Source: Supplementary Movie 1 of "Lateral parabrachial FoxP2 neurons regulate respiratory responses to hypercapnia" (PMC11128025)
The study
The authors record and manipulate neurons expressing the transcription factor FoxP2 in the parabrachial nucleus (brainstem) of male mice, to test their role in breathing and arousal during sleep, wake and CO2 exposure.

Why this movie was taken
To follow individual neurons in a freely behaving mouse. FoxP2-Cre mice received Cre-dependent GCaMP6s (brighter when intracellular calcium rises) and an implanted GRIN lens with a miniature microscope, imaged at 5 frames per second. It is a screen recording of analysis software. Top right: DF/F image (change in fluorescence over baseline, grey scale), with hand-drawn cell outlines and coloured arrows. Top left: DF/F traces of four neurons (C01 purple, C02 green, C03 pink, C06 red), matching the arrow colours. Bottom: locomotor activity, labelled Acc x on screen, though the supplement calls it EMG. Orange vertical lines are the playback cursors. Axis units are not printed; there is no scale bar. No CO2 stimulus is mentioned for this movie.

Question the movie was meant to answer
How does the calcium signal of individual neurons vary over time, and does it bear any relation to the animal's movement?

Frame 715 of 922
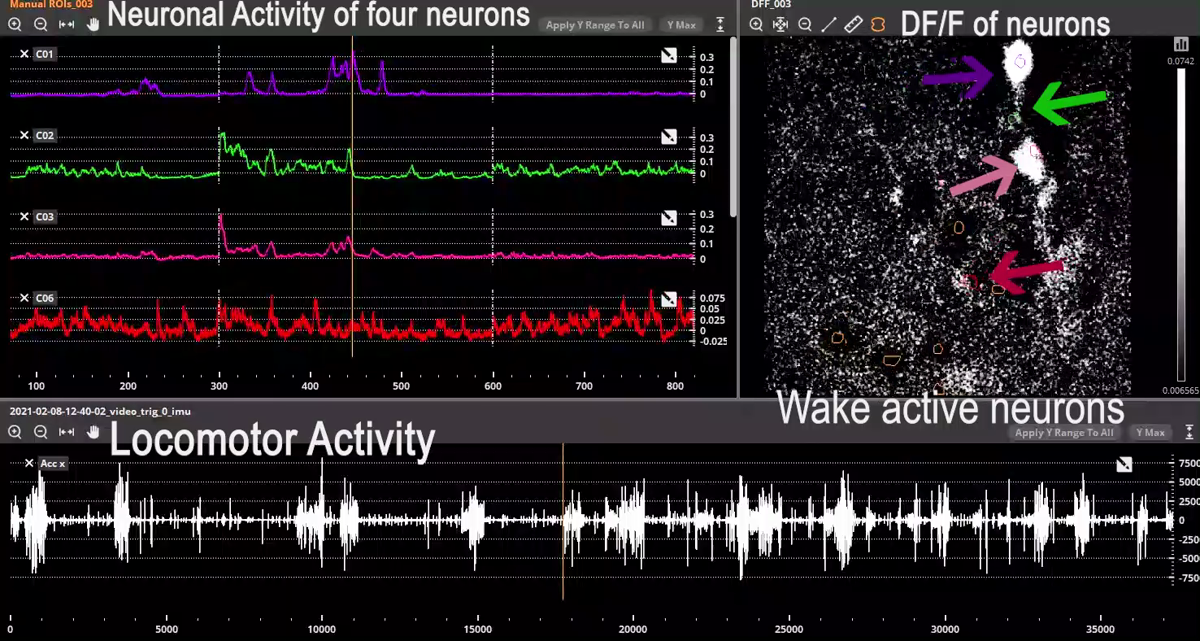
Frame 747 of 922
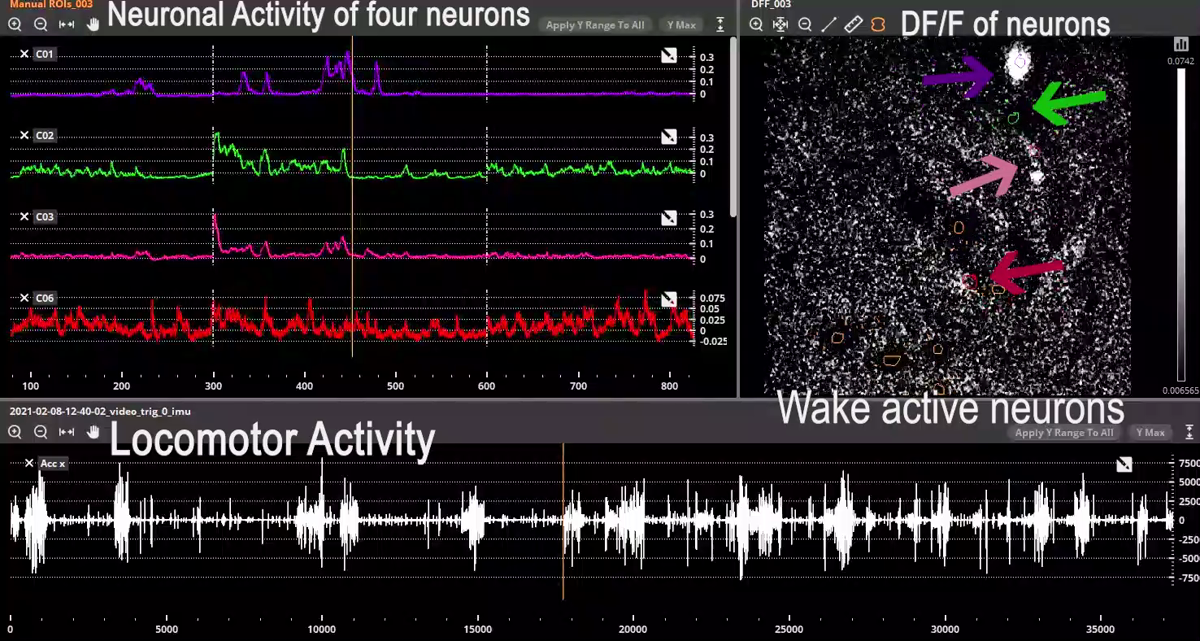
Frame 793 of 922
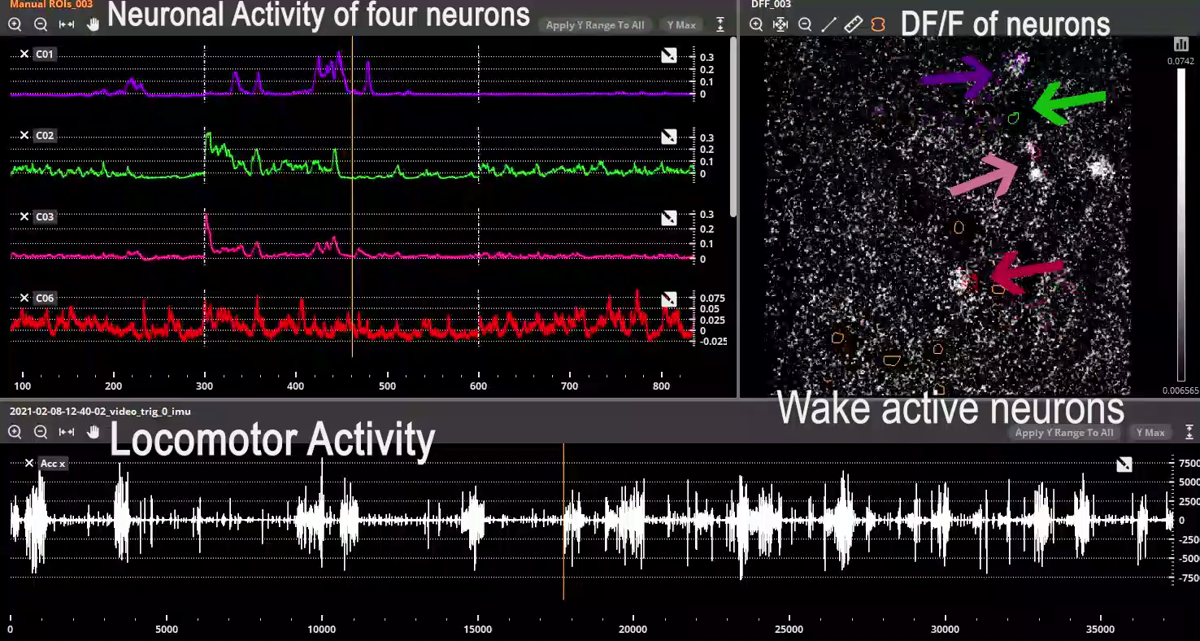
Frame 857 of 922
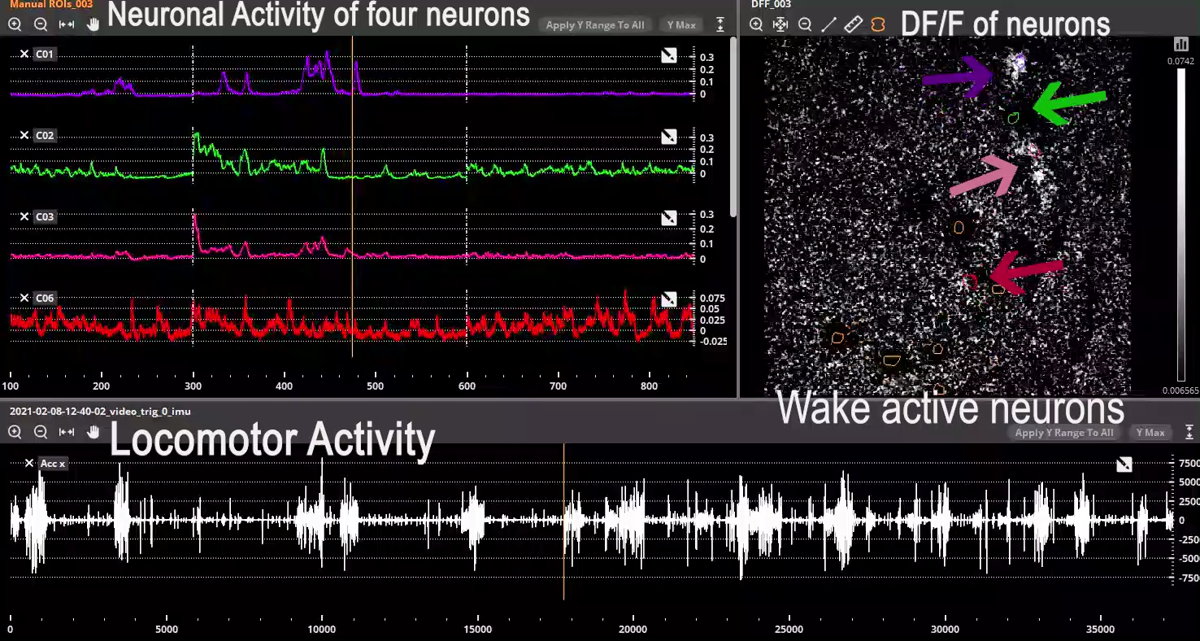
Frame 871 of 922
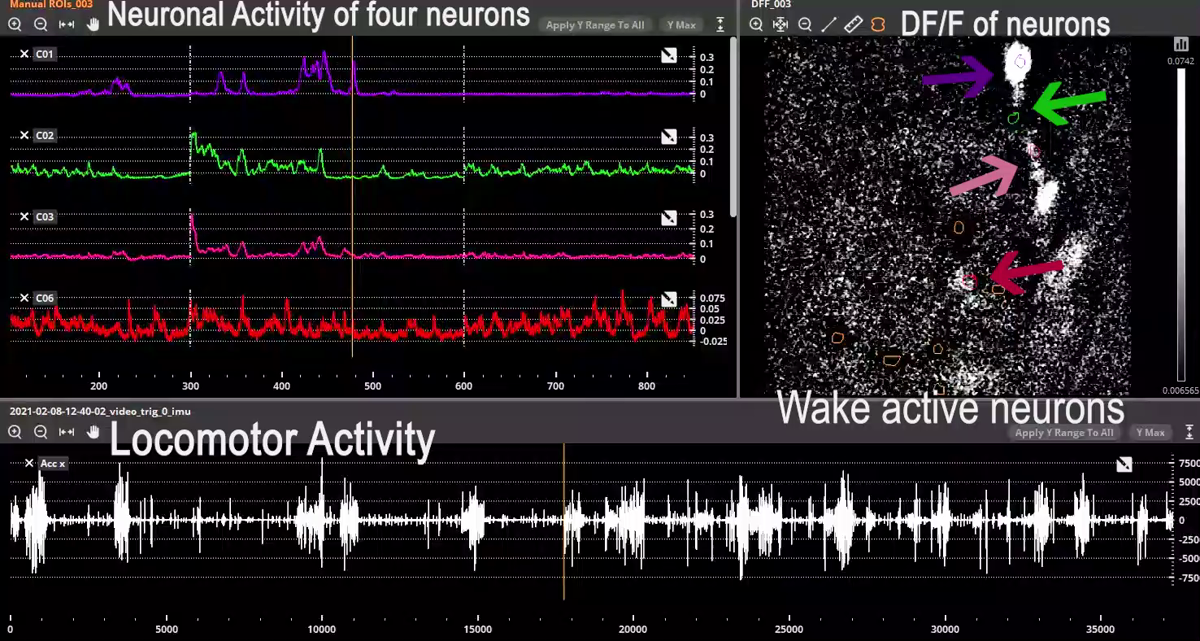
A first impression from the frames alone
The same spatially scattered set of sources lights up twice, about 30 s apart, largely skipping C02. Seen: around frames 710-737 C01, the far source beyond C03, the patch beside C06, the curved diffuse band and a patch at the lower field edge are bright together. At 868-871 the same five places brighten within about a second, while C02 is dark and C03 weak. The notes treat these as separate items and do not mention the recurring lower-edge patch. Inference: a recurring sub-ensemble of FoxP2 neurons and neuropil sharing an input, perhaps tied to a respiratory or arousal event such as a sigh. A brief tissue or focus shift could also do this, since the diffuse parts lie toward the field edge.

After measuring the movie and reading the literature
Two diffuse patches flare together, twice
In one recording from one mouse, two diffuse glowing patches at the edge of the imaged brainstem field brighten together twice about 29 seconds apart, with a loosely matching group of cell-like spots, which fits the partly shared waves of activity the authors already describe.

FoxP2 neurons of the lateral parabrachial nucleus are thought to raise breathing when a mouse wakes, moves or meets CO2. The first reader saw one scattered set of sources light up twice, largely without neuron C02.

What could not be tested comes first. There are no raw frames, so a shift in depth is not excluded. No breathing or EEG is shown, and the movement cursor is too coarse to align. The cause, including a sigh or arousal, is untested.

What holds is narrower than the claim. In one movie of one mouse, a curved band and a ventral patch flare together 2 times, 29 s apart. A template built from the first event picks out both as its two top peaks, for 3 of 3 window choices. The event maps correlate at 0.76, and 0 of 108 other windows match that. Of six regions segmented from the first event alone, 6 of 6 are up in the second; elsewhere at most 4 are.

What fails is the idea of one set acting as a unit. In the first event C01 was already saturated, the far source peaked 4 s before the band, the C06 patch sat on a long plateau, and C03 and C02 began bright. Left-hand sources joined the first event and scarcely the second. With the diffuse areas removed, the second event no longer stands out from an unrelated moment at frame 509, and 21 of 210 possible six-source groups also recur. The lower background rose in the first event but not the second. Skipping C02 is no rule: it is dark in 21 of 90 frames with C01 high, below its base rate of 27%, though more often with the far source (38) and C06 patch (46).

A sideways shift is unlikely, since beads near C03 stay within 1 px per axis. In REM (Movie 2), C01, the far source and the C06 patch are co-active once, while the band only drifts.

The paper already reports synchronized peaks in wake and REM and waves that not every neuron joins. Supplementary Fig. 3 shows the band without comment. Recurring neuropil flares with somata are known from striatum. What is left as new is a paired edge flare seen twice.

I judge this ordinary, partly shared activity plus out-of-focus signal. That the patches are neuropil and share an input is inference.

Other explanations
1. Residual tissue or focus shift (about 15%). Axial shift is NOT excluded: no raw frames, and my blur control was uninformative. Lateral shift: the bead chain by C03 registers within 1 px per axis in both events and also between events; injected 2-3 px shifts are recovered, but that is an easy control, and the movie is already motion-corrected. The edge-dipole test around dark cells was inconclusive: event-1 values up to 11 and event-2 up to 13 grey levels against controls up to 9. Signed maps show no obvious bright/dark pair beside the band.

2. Chance overlap of independently active sources with a real diffuse event (about 20%). For: 21 of 210 six-source subsets recur at least twice; removing diffuse regions loses event 2 in the top ranks. Against: map r=0.76 exceeds 108 of 108 null windows; 6 of 6 event-1 regions up at 871, though three or more of these are the diffuse areas.

3. Blood-volume or light-level change (about 5%). Against: C02 flat in event 2; upper-left background within z=0.7 at 721-729 and 867-879, but -1.1 at 711. For: lower background rises in event 1. Not testable without an isosbestic channel.

4. C06 patch as a separate cell: unlikely; same centroid at event 1 (959,280) and at the C06 peak near frame 275 (961,279), about 10 px from the outline. Probably C06 or its edge (inference).

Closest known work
Nearest: PMC11128025 (source paper, opened). Same neurons and recording type; already reports partly shared synchronous waves in wake and REM with variable membership. Left as new: only the paired flare of the edge band and ventral patch, seen 2 times in 1 movie. Its stated interval, 17-19 s under CO2, is not the 29 s here, and one interval is no rhythm.

PMC6338468 (opened in passages): striatal cholinergic interneurons, GCaMP6s, nVista. Same: recurring neuropil flares with soma signals, read as pooled network activity. Differs: fills the whole field and precedes somata; here local, and after the far source.

PMC4773416 (opened in passages): dorsal pons. Same: highly correlated neurons in one field, neuropil contamination checked with two-photon. Differs: other nucleus and cell types.

PMC9643001 (opened in passages): RTN, raphe, pFL. Same method in freely moving mice; movement-artefact controls; sigh-type transients in pFL, none found in RTN. Differs: other nuclei.

PMC6996931 (abstract only): brainstem ensembles with synchronous firing at P-waves; not this population.

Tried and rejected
- Same full set twice: rejected (order, saturation, left sources). Template without diffuse regions does not single out event 2.
- C02 exclusion as a rule: rejected for C01 (21 of 90 frames, below base rate).
- Wide-window centroid motion control: injected 2 px read as at most 1.6 px; discarded, replaced by registration.
- Blur as a defocus test: uninformative.
- Dipoles around dark cells: noisy, injected 4 px shift not clearly separable.
- Alignment with movement: cursor too coarse.
- Band repeat in Movie 2: drift only.
- First script crashed after the event-1 table; rerun.

